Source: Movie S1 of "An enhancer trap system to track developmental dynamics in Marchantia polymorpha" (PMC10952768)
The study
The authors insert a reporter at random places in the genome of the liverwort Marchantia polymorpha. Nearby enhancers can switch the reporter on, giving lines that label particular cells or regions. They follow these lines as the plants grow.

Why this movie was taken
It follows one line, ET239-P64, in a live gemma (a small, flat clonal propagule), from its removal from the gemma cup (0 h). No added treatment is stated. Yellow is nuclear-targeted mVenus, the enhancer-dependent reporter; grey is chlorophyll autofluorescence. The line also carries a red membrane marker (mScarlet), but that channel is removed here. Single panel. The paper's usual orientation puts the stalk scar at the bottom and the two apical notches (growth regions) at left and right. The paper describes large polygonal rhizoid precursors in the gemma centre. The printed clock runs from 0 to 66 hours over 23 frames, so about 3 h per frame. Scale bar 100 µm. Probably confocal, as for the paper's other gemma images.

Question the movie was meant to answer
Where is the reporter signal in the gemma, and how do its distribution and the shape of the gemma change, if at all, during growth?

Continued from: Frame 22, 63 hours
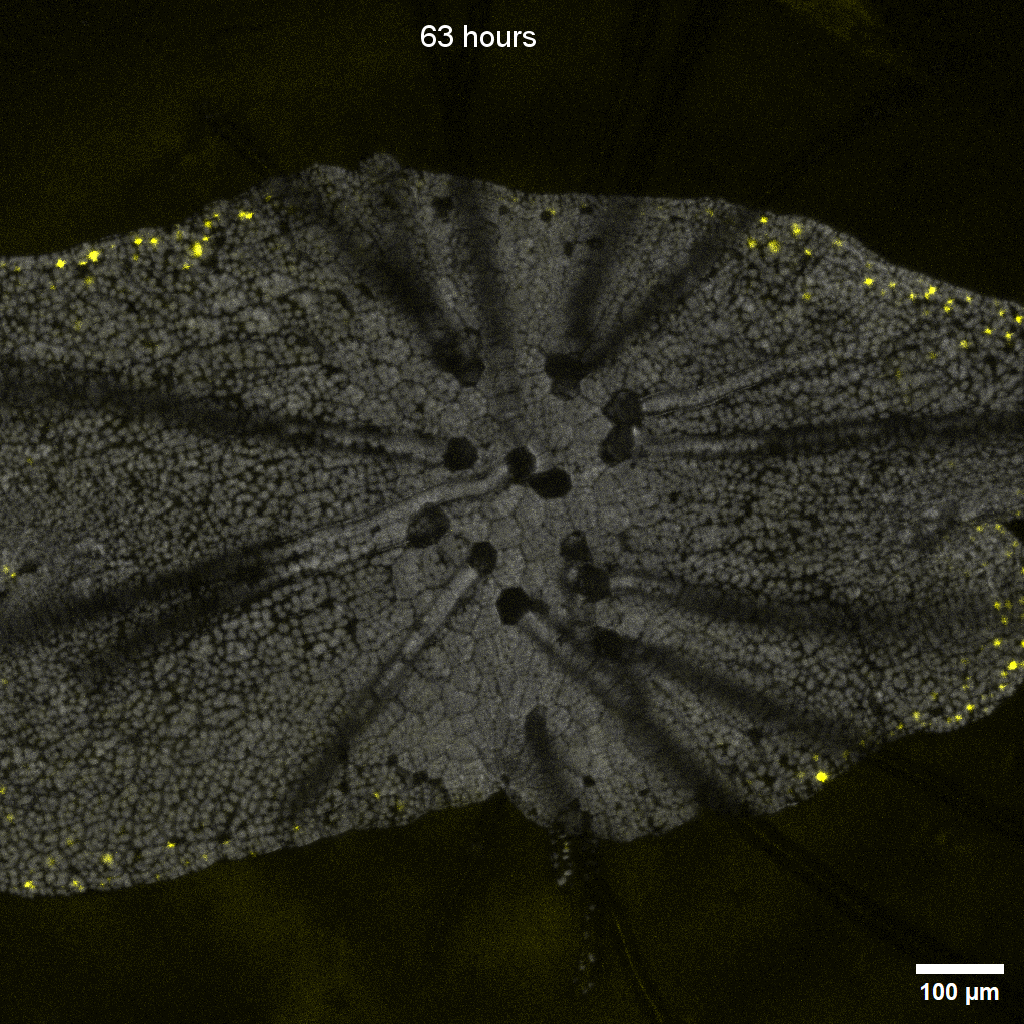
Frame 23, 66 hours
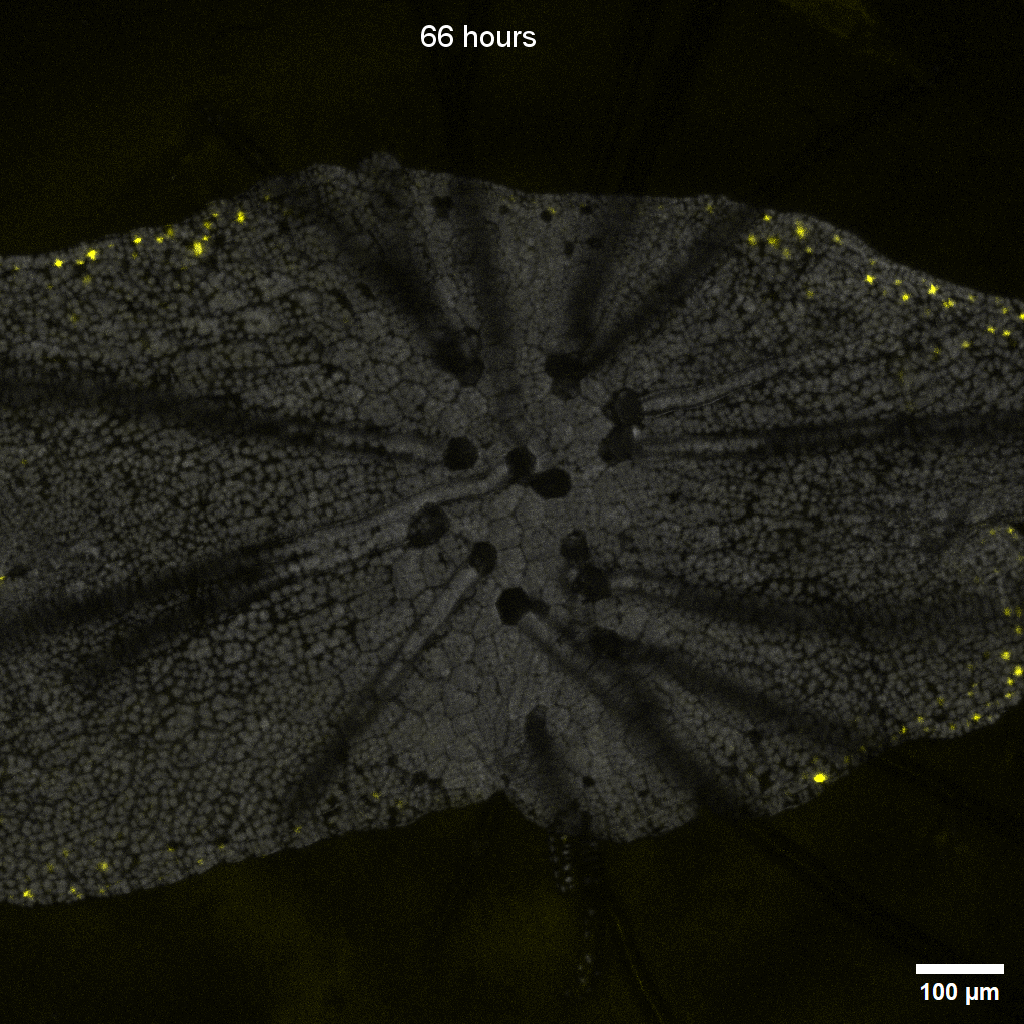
The gemma continues its two-ended growth with no new developmental event. Over 3 hours both pits move outward by roughly 10-15 µm, similar to or slightly slower than before, and the lobe margins on the faster notch's basal side and the slower notch's basal lip shift by about 10 µm. The central precursors, stalk scar and midline margin stay fixed, so the rhizoid-bearing centre still acts as an anchor. At least one pale precursor facing the slower notch still shows no clear tube.

The same marginal nuclei keep mVenus, including the recently activated apical-side cluster, and part of the slower notch's inner row is still in view. Chlorophyll and background dim together across the frame, so the slight fall in many spots is not evidence of shut-off.

Over 66 hours, then, a compact disc becomes an elongated thallus. The reporter changes from a single thin edge pattern to one with a second, inner row at both notches, probably as the growing edge splits into upper and lower margins, with added patches in older flanks and none in rhizoids. The enhancer probably follows margin identity; the signal controlling it remains unknown.

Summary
A *Marchantia* gemma leaves dormancy through growth at its two notches and rhizoid outgrowth from its central precursors. At 0 h it is a compact disc about 670 µm wide. Tissue flanking the notches then enlarges, reaching roughly 810 µm by 18 h and the field edge around 36 h. One notch leads at first; by 54-63 h both pits advance at similar rates. Small cells near the notches suggest division there, but no division is resolved. The centre expands modestly until about 36 h, then stays almost fixed.

The first rhizoid bulges at 12 h and is about 400 µm long by 18 h. A few follow at 24-27 h, one apparently from the hidden face, and at least five more by 36 h. The radiating set, still gaining members at 48-54 h, probably serves anchorage and uptake.

The reporter mVenus begins in a thin rim of edge nuclei. A second, inner row then appears at the faster notch, faint by 18 h and bright on both lobes by 36 h, and on the slower notch's basal lobe from about 42 to 54 h. Patches of older flank margin brighten from about 39 h onward.

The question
The reporter marks margin cells. At 0 h nearly all labelled nuclei lie within about 20 µm of the perimeter. As the lobes grow, the outer rim stays lit and a second row forms some 20-45 µm inside it, first at the faster notch and roughly a day later at the slower one. The same line's other movie is described as showing this second row as the thallus splits in depth, so the edge is probably becoming separate upper and lower margins. Bright nuclei near the midline, apical and beside the stalk scar, fade. Apart from a few isolated, weak nuclei deep in the lobes, the interior, central tissue and rhizoids lack clear signal. Meanwhile the disc becomes a thallus elongated along the notch-to-notch axis.

The movie answers location and shape change clearly to 36 h, but later distribution only partly, because the lobes leave the field. It cannot resolve depth or separate new transcription from persistent mVenus.

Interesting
1. The second row appears at the two notches about a day apart, the faster-growing notch first. Row formation may follow each notch's own progress rather than time since leaving the cup. The order is clear in this gemma, the cause is not. Test with z-stacks of this line plus a dorsal identity reporter (MpC3HDZ turns on at 1-2 days, PMC11634034).

2. Older flank margin brightens late: on the faster-notch half's apical flank from about 39 h, then on the slower-notch half's basal and apical flanks from 51-60 h. The enhancer may respond to maturation or local state, not just new margin. I am fairly confident of the brightening, not of its cause; focus could contribute. Test with z-stacks and a destabilised reporter.

3. Neighbouring rhizoid precursors launch almost 40 h apart, from 12 h to 48-54 h. They may differ in maturity or in sensitivity to a shared cue. The asynchrony is clear, the mechanism unknown. Test by mapping launch order on both faces across many gemmae, with an auxin reporter and auxin treatment.

4. The dark cells inside the original margin, probably oil body cells, seem sparse in newly built lobes. New tissue may not yet specify them. Confidence is low, since growth spreads cells apart. Test with BODIPY staining or an oil body cell marker over time.

